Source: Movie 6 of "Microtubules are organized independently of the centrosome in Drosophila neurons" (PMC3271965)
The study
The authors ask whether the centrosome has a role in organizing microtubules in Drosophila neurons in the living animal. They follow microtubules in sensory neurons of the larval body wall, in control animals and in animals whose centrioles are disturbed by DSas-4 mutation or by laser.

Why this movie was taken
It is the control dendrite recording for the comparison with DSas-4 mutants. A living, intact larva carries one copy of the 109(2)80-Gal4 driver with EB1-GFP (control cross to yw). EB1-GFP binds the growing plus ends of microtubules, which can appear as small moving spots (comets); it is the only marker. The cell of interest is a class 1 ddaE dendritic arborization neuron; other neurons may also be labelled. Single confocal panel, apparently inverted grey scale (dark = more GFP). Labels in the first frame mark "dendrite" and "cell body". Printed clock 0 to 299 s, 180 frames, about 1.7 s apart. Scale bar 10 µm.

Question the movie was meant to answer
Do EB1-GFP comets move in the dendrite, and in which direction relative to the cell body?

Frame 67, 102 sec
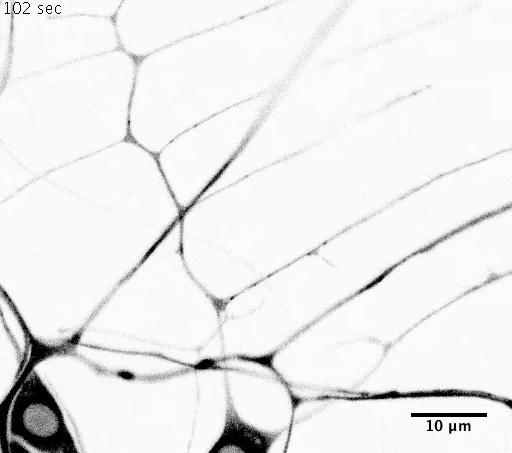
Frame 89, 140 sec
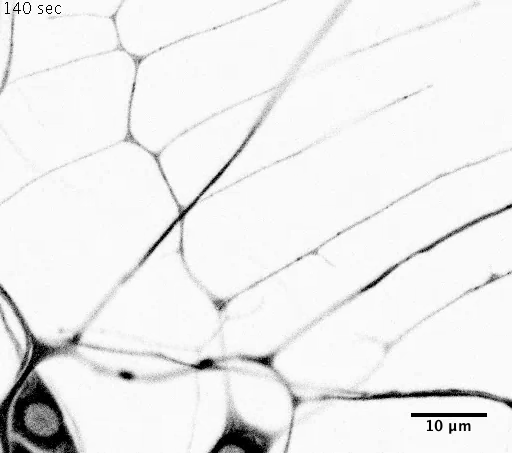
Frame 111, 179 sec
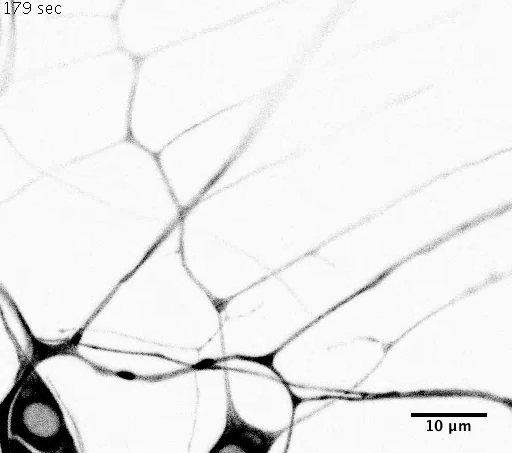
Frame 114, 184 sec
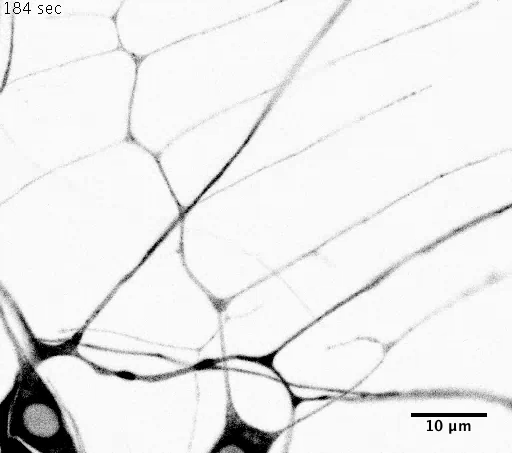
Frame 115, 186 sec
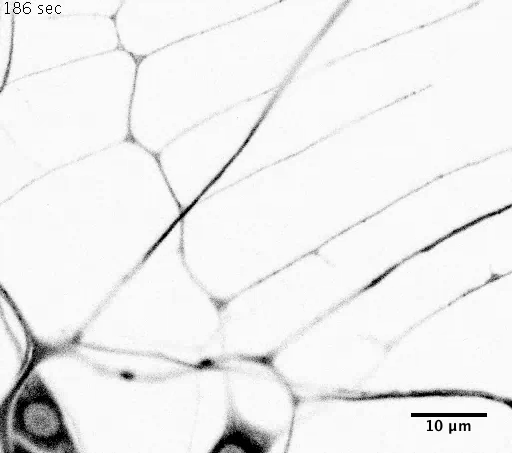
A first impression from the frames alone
A plus end apparently turns the wrong way at a branch point and grows about 13 µm away from the soma, past later branch points. Seen: a side-branch comet reaches its branch point at about 82 s, EB1-GFP gathers there for about 15 s, and a comet then leaves up the trunk, away from the soma. It passes a soma-directed comet near 140 s, slows near the next branch point at about 172 s, and is last seen beyond it near 200 s. Known: kinesin-2 with Apc and EB1 normally steers ends toward the soma. Inference: one plus end turned outward after a delay. The result would be a long plus-end-out microtubule made in an unperturbed control without any centriole or nucleation fault, so steering errors alone could supply the minority polarity. The delay could be a slow steering choice or the start of a new microtubule.

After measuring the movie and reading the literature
A microtubule tip turns away from the soma
In one normal fly sensory neuron, one of five growing microtubule tips that could be followed from side branches through junctions turned away from the cell body, without a clear stop, and grew about 10 µm (possibly 14 µm) outward, while the other four turned toward the cell body.

What could not be tested comes first: the microtubule lattice is unlabelled, no steering protein was imaged, and this is one event in one cell. The cause of the turn is therefore open.

In fly dendrites most microtubules grow toward the cell body. When a growing end leaves a side branch it must choose a direction at the junction; kinesin-2, Apc and EB1 normally guide it toward the soma (PMC5940173; PMC7394546). The first reader saw one end choose the other way in a control ddaE neuron.

The turn holds up. With the background removed, a single spot is followed in every frame from 46 to 69. It leaves the left side branch, touches the corner of the junction at frames 55-57, hugs the near wall and moves up the trunk away from the soma. Its speed is 0.125 µm/s before, 0.117-0.136 at the junction and 0.152 after. No comet feeds in from the proximal trunk or the neighbouring branch. The claimed 15 s gathering is not there. Three points speak mildly against one continuous comet: a halt of up to 5 s, a dim frame 58, and a brighter spot afterwards. Focus and a thicker process explain these, but an end and restart on the spot is not excluded.

The comet crosses a soma-bound comet at frames 86-87 and meets a second side-branch comet at the next junction at frame 106, some 10 µm on. From 107 to 112 the only visible spot stays or drifts soma-ward and focus fades. At 114 one spot is outward and a weaker one soma-ward; the outward one ends by about frame 127 at the base of another branch. That it is the first comet is likely (about 0.7) but inferred, so only the 10 µm run is secure.

By the same method four other side-branch comets turned soma-ward, one less certainly: outward 1 of 5. Angles do not explain it. In the one comparable movie, the DSas-4 dendrite, no full outward turn was seen; one comet turned correctly and one trunk comet strayed into a branch mouth and vanished.

The source paper counts about 11% outward comets in control dendrites; I found no mention of turns, and its projection of this cell marks only soma-ward comets. Later work names this very error as what steering prevents. The primary steering papers could not be read and may already contain it.

So this is one clean example of a known kind of failure. That errors could alone supply the minority polarity is untested: two other outward comets have no traced arrival. Counting turns over many control movies with a lattice marker would settle it.

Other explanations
1. The arriving comet ends and a new one starts at the node (branch points hold nucleation sites, PMC7067398). For: brief hesitation at the corner, intensity dip at frame 58, brighter comet afterwards. Against: no frame without the spot, no second spot, similar speed; dip and brightness also fit focus and a thicker process. ~7%.
2. The outward comet comes from the proximal trunk or right branch. Against: kymographs B and G are empty there before frame 61. <2%.
3. Artefact or moving vesicle. For: z-jitter, compression blocks; EB1-GFP alone. Against: persists ~65 frames at 0.10-0.15 µm/s like the other comets. <3%.
4. At the second node the post-114 outward spot is not the same comet: it is the right-branch comet turned outward (~15%), or a new comet (~15%). For: no outward spot at 107-112, soma-ward drift, focus loss. Against swap: the right-branch comet was already heading soma-ward and a soma-ward spot is present at 114. This limits the sure run to ~10 µm.
5. Steering errors as the main source of minority polarity: not tested. Two other outward comets (frames 16-51 proximal trunk, 8-24 near the top) start at or near nodes with no traced arrival, so the one turn explains at most part of the outward comets even here.

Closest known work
Nearest opened: PMC5940173 (passages). It states that steering stops a microtubule entering a branch point from turning away from the cell body and making a plus-end-out microtubule, citing Mattie 2010 and Weiner 2016. Same: exactly this error and its consequence. Left as new: one such event followed in a control cell, with its ~10 µm run.
PMC7394546 (opened, passages): plus ends turn toward the soma along stable microtubules at da-neuron branch points, Kinesin-2 dependent. Differs: correct turns, mainly the soma.
PMC7067398 (opened, passages): ~10% plus-end-out in control ddaE trunk, ~25% on gamma-tubulin loss; nucleation sites at branch points. Differs: nucleation, not wrong turns.
PMC3570434 (opened, passages): mixed polarity in young dendrites; nothing on turning in the passages read.
Mattie et al. 2010 and Weiner et al. 2016 were not returned by checks or 37 and not read. They may already report outward turns in controls, which would remove what is new.

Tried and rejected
- The 15 s dwell: not supported; at most ~5 s.
- Entry from proximal trunk or right branch: none.
- Geometry as sole cause: the outward turn is the sharper of the two.
- Run into left branch 2 or further up the trunk: none seen after ~frame 127.
- Path tracker jumped to the opposing comet and the 2D tracker failed after frame 106; both stretches discarded, replaced by kymograph reading and a check positions.
- Proximal outward comet (frames 16-51) as a second turn: start too crowded and out of focus.
- Full outward turn in the DSas-4 dendrite: not seen.

